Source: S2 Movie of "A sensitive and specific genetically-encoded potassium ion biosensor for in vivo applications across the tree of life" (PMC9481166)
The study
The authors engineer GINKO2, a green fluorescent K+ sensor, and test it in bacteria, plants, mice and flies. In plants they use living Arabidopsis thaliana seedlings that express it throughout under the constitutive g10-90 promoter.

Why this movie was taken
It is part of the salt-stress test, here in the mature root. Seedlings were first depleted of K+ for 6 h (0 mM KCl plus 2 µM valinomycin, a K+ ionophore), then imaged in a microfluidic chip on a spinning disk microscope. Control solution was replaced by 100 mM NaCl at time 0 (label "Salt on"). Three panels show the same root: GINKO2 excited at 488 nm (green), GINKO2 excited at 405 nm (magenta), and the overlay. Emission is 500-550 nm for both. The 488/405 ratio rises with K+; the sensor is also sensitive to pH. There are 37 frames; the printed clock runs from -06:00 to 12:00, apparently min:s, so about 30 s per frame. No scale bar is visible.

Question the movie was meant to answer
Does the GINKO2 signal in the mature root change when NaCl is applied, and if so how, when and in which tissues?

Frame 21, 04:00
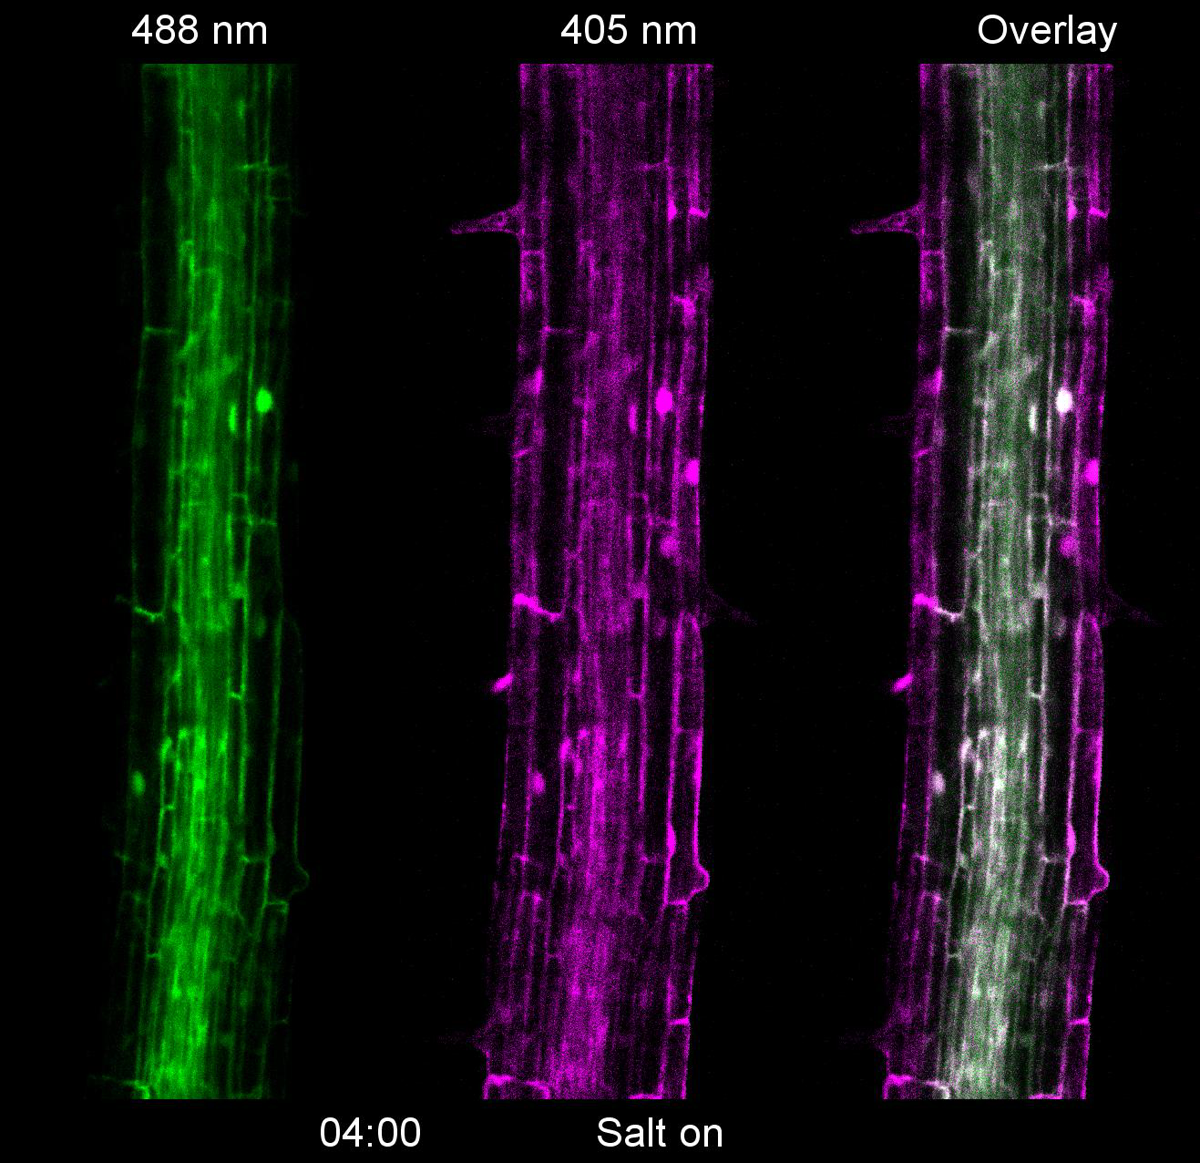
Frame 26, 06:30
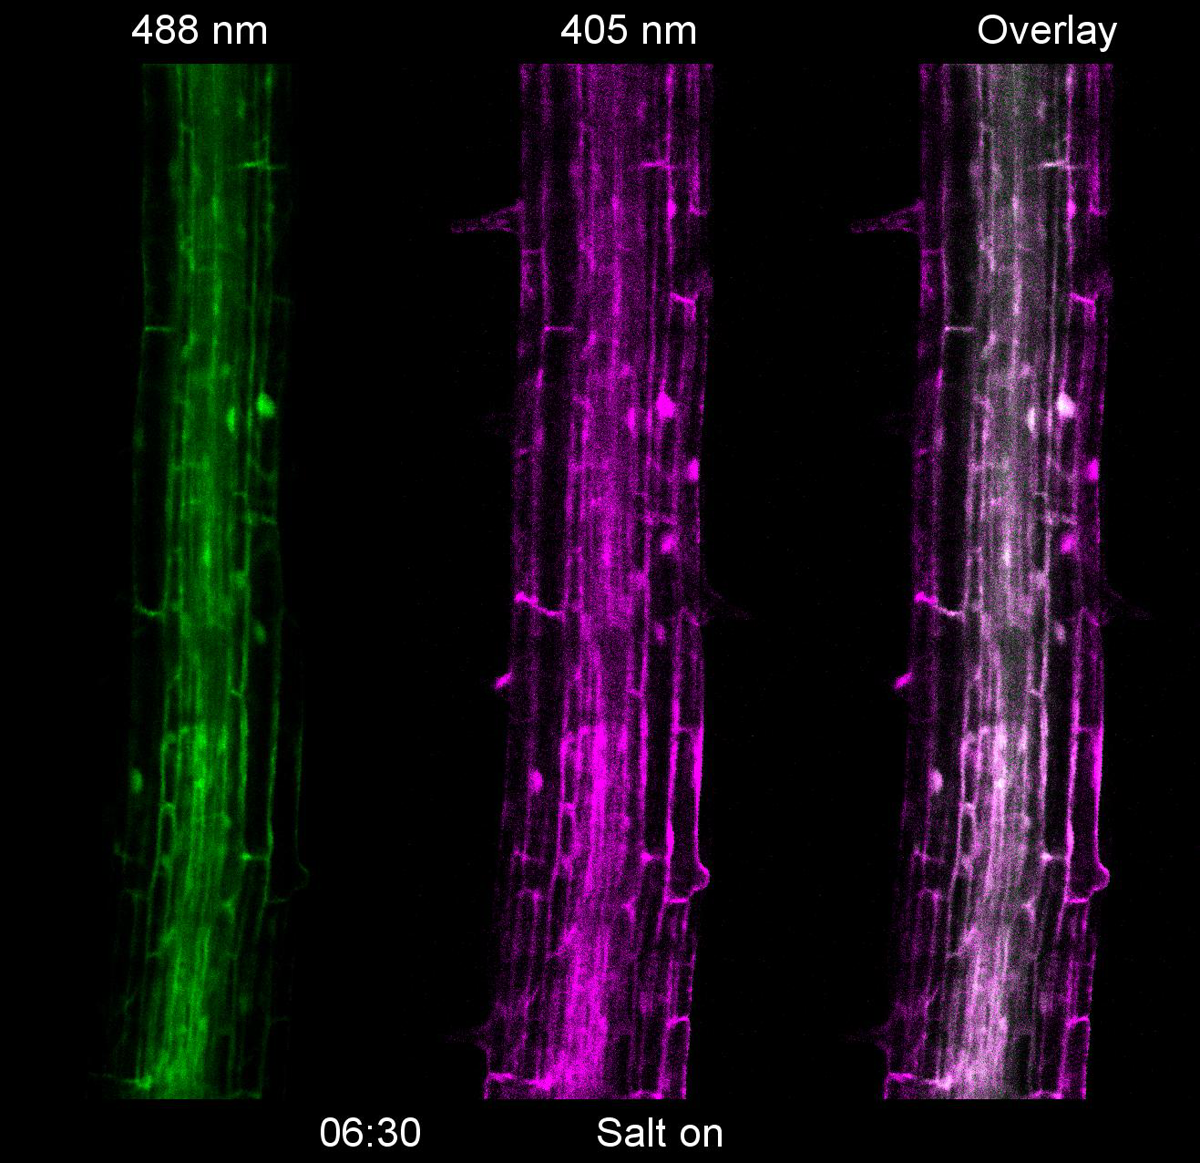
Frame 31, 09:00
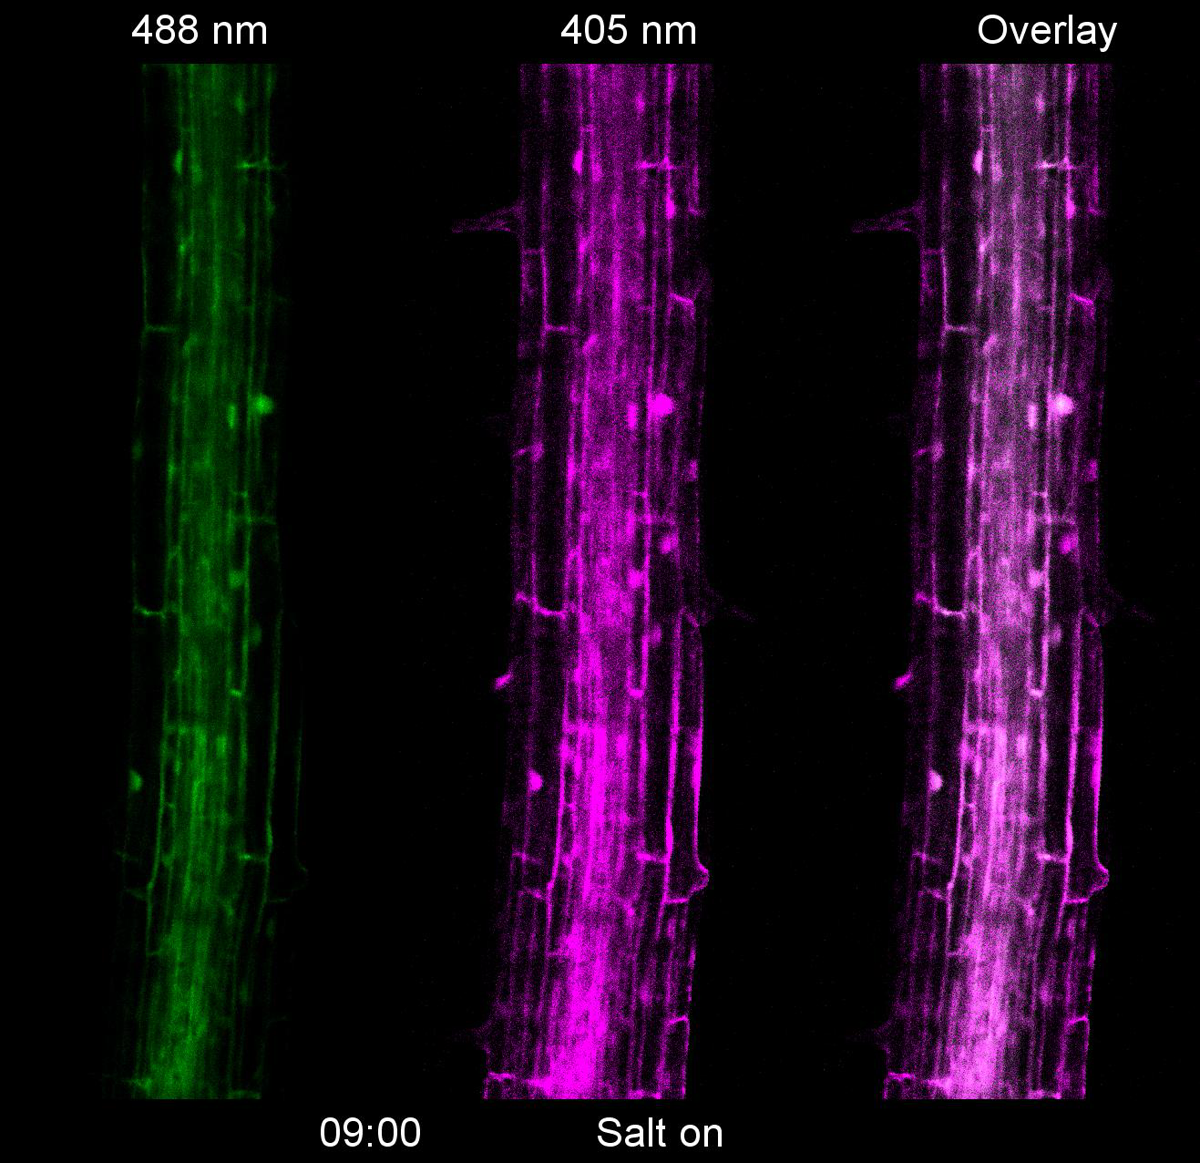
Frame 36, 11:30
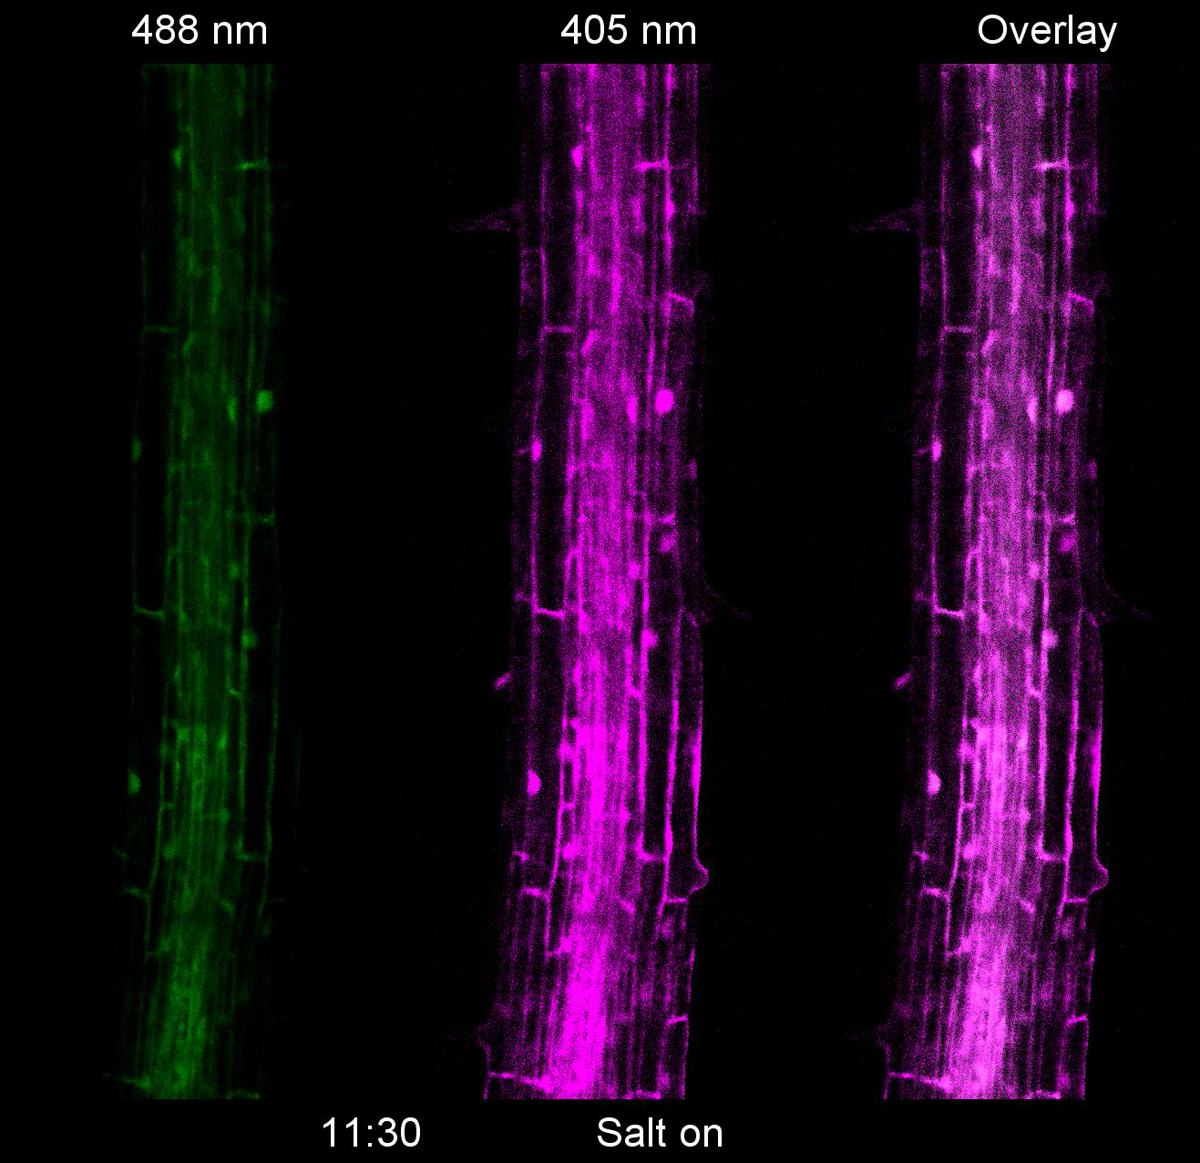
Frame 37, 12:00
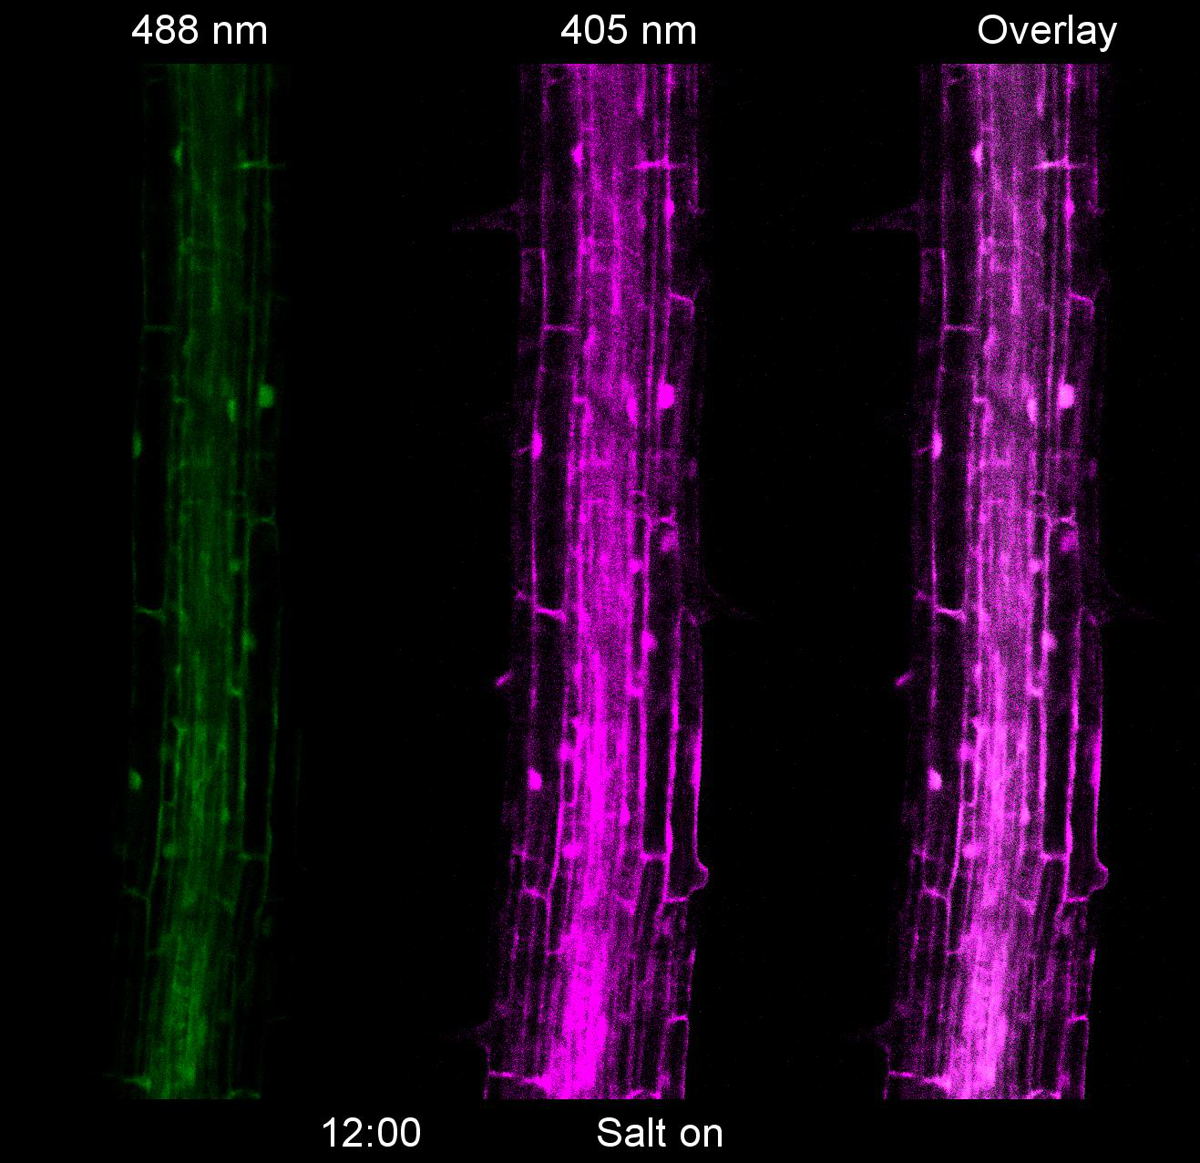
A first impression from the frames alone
The flank that switches abruptly then loses its 405 nm signal early, while the late-switching flank stays bright. Seen: outlines on the early flank are strongest at 405 nm around 02:30-03:00, look clearly weaker in the lower close-up by 03:30, and are faint by the end. The lower cells of the opposite flank stay bright at 405 nm to 12:00. Both flanks received the same imaging schedule, so bleaching alone does not easily explain the difference. Inference: the abrupt cells may be losing sensor or cytoplasm through membrane failure, so the switch there could be injury and not regulated K+ efflux. Flank-specific focus change is the main alternative. This qualifies the notes' reading that bleaching is simplest.

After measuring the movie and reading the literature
Uneven late dimming of salt-treated root flanks
In one salt-treated root the outer cells brighten and then fade at one colour on both sides, with only the lower right staying bright, so fading does not mark the side that reacted first and does not show that its cells are dying.

The cause of the fading cannot be settled from this movie: a viability dye, inert reference protein, z-stack or washout would be needed, and none exists. What can be settled is whether fading follows the early flank. It does not, in this one root.

Seen. Outer cells first swap signal: 488 collapses and 405 rises about threefold, as GINKO2 does without K+ (spectra), with a pH caveat the authors raise. The left edge swaps first in 88 of 102 rows. The 405 signal then fades. In the lower half the reported contrast is real: 10 of 10 left segments but 4 of 10 right segments fall below 60% of peak, and pooled retention is 44% against 70%.

Against the claim. In the upper half, 9 of 9 left and 10 of 10 right segments fall below 60%, and the late right flank keeps less (31% against 41%). Across 39 segments switch time is unrelated to loss (rho 0.12). The left is not faint: 16 of 19 segments end above pre-salt 405. One result leans the other way: sharper switches lose more (rho 0.42), but only through the right flank.

Early-flank injury also predicts emptying cells there alone. Instead one nucleus on each flank dims by about two-thirds and another left nucleus, probably cortical, brightens; the steepest 30-s fall is on the late flank.

Inferred. Focus drift with some bleaching is my leading reading, at about even odds. The outer strip fades more than an inner one in 37 of 39 segments, though inner tissue is still switching. The view shifts at salt onset. Segments with stable structure keep more signal (rho 0.52), yet this fails within the left flank (0.16). Bleaching alone is disfavoured: 29 of 39 segments fade faster after peak than before salt, pre-salt decay predicts nothing, and the root tip does not fade. Two-sided sensor loss therefore remains possible, at about one in five as a rival, and I put the specific novel version at 0.1.

Source paper. S10 draws a bright right edge and a fading, diffuse left without comment. Both edges there turn near 2 min, and I could not match its line to the movie. Fig 5C averages ratios over roots. PMC9871814, opened, makes uneven solution arrival a plausible reason for the flank delay, untested here. What is left as new is a technical caution, so I score it low.

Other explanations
1) Membrane failure specific to the early flank (first reader), ~8%. For: lower-half contrast; sharper switches lose more (rho 0.42). Against: upper late flank fades more (0.31 vs 0.41); one nucleus on each flank dims by two-thirds (226 to 77; 252 to 83) and another left nucleus, probably cortical, brightens 143 to 250; largest 30-s fall after peak is similar in the upper flanks (median 0.15 and 0.17) and lower left (0.19), the biggest single fall being on the late flank (0.31). Needed and not runnable: propidium iodide, washout.
2) Sensor loss, dilution or injury in outer cells of both flanks, ~22%. For: two-sided, outermost, faster than pre-salt decay in 29 of 39 segments. Against: 33 of 39 segments end above pre-salt 405; upper-left haze existed at 488 before salt. Not excluded.
3) Regional difference sparing the lower right (cell identity, expression, light or solution access), ~12%. Untested.
4) Later pH or K+ effect on 405 itself, ~8%. The paper reads a 5% pHGFP rise as slight epidermal acidification; untested here.

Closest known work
Nearest: PMC9481166 (opened, source): same treatment and zone, S10 shows a persistent right edge and a fading diffuse left. Left as new: only the measurement that 405 fading is two-sided and unrelated to switch time in this root, which is a technical point. PMC9871814 (opened): dual-flow RootChip, NaCl Ca2+ responses depend on first contact site; solutions on the two sides need not mix, which makes uneven arrival a plausible cause of flank timing; no K+ or signal loss. PMC9960406 (opened): pHGFP in salt-treated roots, cortex and epidermis relatively more acidic than stele without knowing if pH truly fell; no K+ or flank comparison. PMC5979493 (not opened): review of ROS-activated channels.

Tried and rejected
Switch time as predictor of loss; left-only nuclear loss (3 of the 8 blobs quoted; the rest were edge structures, saturated or intermediate: right nuclei 478 and 808 fell about 21-28%); left 405 falling below pre-salt; whole-flank difference with a wider strip; post-salt haze as vacuole rupture; pre-salt bleach rate as predictor (none); structure loss as predictor (mixed: right yes, left no). A 405+488 total gives the same pattern (end/pre-salt medians left 0.40, 0.35; right 0.28, 0.54) but depends on display scaling. First edge masks were disturbed by root hairs and refitted. Searches for minute-scale salt death in roots gave no direct match. 'Artefact' is the likeliest category, not a demonstrated one.

